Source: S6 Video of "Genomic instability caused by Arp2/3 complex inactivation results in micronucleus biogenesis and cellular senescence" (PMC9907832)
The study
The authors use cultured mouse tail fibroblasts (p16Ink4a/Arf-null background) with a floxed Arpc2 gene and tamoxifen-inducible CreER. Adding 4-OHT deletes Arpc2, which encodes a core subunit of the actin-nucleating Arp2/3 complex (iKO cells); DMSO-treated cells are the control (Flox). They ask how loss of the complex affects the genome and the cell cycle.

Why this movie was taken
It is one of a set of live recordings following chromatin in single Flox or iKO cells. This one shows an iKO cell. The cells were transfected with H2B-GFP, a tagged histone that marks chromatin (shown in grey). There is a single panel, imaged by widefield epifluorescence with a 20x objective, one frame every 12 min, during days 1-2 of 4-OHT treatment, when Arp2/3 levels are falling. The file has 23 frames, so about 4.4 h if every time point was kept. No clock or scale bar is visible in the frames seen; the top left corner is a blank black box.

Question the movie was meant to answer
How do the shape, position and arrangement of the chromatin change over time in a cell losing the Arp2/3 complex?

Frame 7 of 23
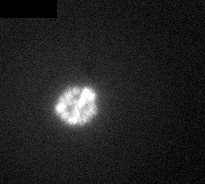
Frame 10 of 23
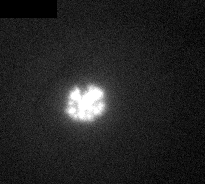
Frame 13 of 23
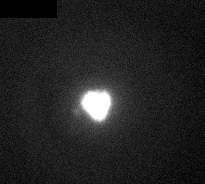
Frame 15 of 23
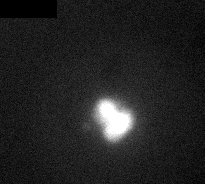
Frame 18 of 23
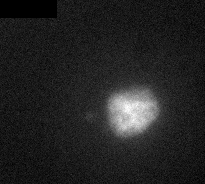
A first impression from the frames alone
The cell leaves a roughly two-hour mitosis with all its chromatin in one nucleus. Seen: the chromosomes are condensed from frame 5 to about frame 15-16, then relax into one large nucleus with no separated daughter sets in any frame. The notes put final total H2B-GFP at about 110% of the starting value, where one daughter should hold about half. Companion Flox cells were reported to separate 24-36 min after first appearing condensed. Inference: this is mitotic slippage or a failed anaphase that gives a tetraploid cell. In a p16/Arf-null background such a cell might keep cycling, so this would be one route from falling Arp2/3 to genome doubling. A single cell cannot establish cause.

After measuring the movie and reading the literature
A cell enters mitosis but fails to divide
One mouse fibroblast losing the Arp2/3 complex keeps its chromosomes condensed for a little over two hours and then returns to a single nucleus with nearly all its tagged chromatin plus a tiny micronucleus, which is what the source paper made this movie to show.

What could not be tested comes first. The movie has no DNA stain, cyclin B1, Mad2, spindle marker or z-stack, and ends about 1.4 h after the chromatin relaxes. It cannot show 4N content, strict slippage, cause, or later cycling.

What is seen is one cell. Its chromatin stays condensed for 12 frames (5-16), about 2.2-2.4 h, then returns to one nucleus. It never separates: six thresholds find one object in frames 10-18, while the same test splits all three dividing cells within one frame of their single-object stage. Dividing cells spend only 2-3 frames condensed as one object.

The tagged histone ends at 108-111% of its start. In cells that divide, each daughter holds 40-42% of the mother's signal, so a lost daughter would have been obvious. The signal is not a DNA measure: it drifts from 97% to 114% across the three undivided cells, and two daughters recover only 81-83%.

One correction: from frame 13 a faint micronucleus, about 0.4% of the signal, lies beside the nucleus, as the authors mark.

The outcome repeats in 2 of 5 other movies opened, S5 and S7, and is absent in Flox S1, Flox S2 and iKO S3. These are chosen examples, not a rate.

The best explanation is premature mitotic exit with unsegregated chromatin. Lobed chromatin in frames 14-16 leaves room for an abortive anaphase, and saturation limits the test.

The paper says all of this. The cell is Fig 5B, second row. The text describes a prolonged prometaphase or metaphase, no anaphase, and return to interphase with twice the normal chromatin. Fig 5E gives nearly 30% of 70 iKO against 10% of 71 Flox cells, p=0.003. The first reader's comparison of many cells is therefore done. Since one in ten controls also exits early, this single cell cannot be blamed on Arp2/3 loss.

The further idea, that such cells might keep cycling because p16 and Arf are missing, is not supported. A reviewer raised multiploidy; the authors answered that they think a p21-mediated G1 arrest follows completed or aborted division. That is their inference, not tracking. The G2/M-like fraction is not raised in iKO cells either: 18.1% against 19.9% at 6 days, and lower than Flox at 9 days.

The nearest outside paper opened, PMC6520610, reports spindle and congression defects after Arp2/3 inhibition, not this outcome in the passages read. The observation is real, but it is the published point of the movie.

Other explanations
1) Abortive anaphase, or a split that re-merged. For: lobes in frames 14-16; saturation and 12-min sampling could hide a brief separation; in S7 one of seven tested frames (frame 10) splits at a single threshold. Against: no split in frames 10-18 here at any threshold, where three dividing cells split in one frame interval. About 12%.
2) Two daughter nuclei stacked in z. For: single-slice widefield would sum both. Against: one smooth outline, solidity 0.97-0.98, in frames 17-23 while moving about 40 px. Not excluded without a z-stack. About 3%.
3) A daughter lost from the field or focus. Against: 108-111% kept, where one daughter holds 40-42%. Under 1%.
4) Background failure unrelated to Arp2/3 (imaging, transfection). For: 10% of Flox entries also exit early. Against, for the population only: about three times more in iKO. For this one cell the cause is unresolved. S3 Fig shows 4-OHT with CreER alone does not raise micronuclei or slow growth, but it does not score premature exits.

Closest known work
PMC9907832 (source, opened): same cell, same conclusion, with rates and controls. Nothing in the main finding is left as new; only slippage versus abortive anaphase is open. 
PMC6520610 (opened, passages only; nearest outside paper): Arp2/3 inhibition lowers spindle actin, impairs spindle formation and gives mitotic defects in non-transformed cells. Same complex and stage; no exit into one nucleus found in the passages read. 
PMC2834648 (opened, passages only): slippage in non-cancer cells under a microtubule poison, 16 of 23 cells. Same class of outcome, but drug-caused and with fragmented nuclei. 
PMC6274067, PMC4224386 (abstract openings only, not opened): fate of tetraploid cells after slippage; p53-dependent G1 arrest.

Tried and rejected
Daughter lost from the field (signal kept). Missing or repeated frames (none found). Saturation as the source of the 110% (end frames unsaturated). Hidden split at higher thresholds (none in frames 10-18, positive controls split). 'No Flox cell does this' (paper: 10%). Continued cycling (movie too short; authors argue G1 arrest). Population genome doubling (G2/M fraction not raised). My earlier statement that the review letters do not discuss mitotic exit was wrong; the first letter does.

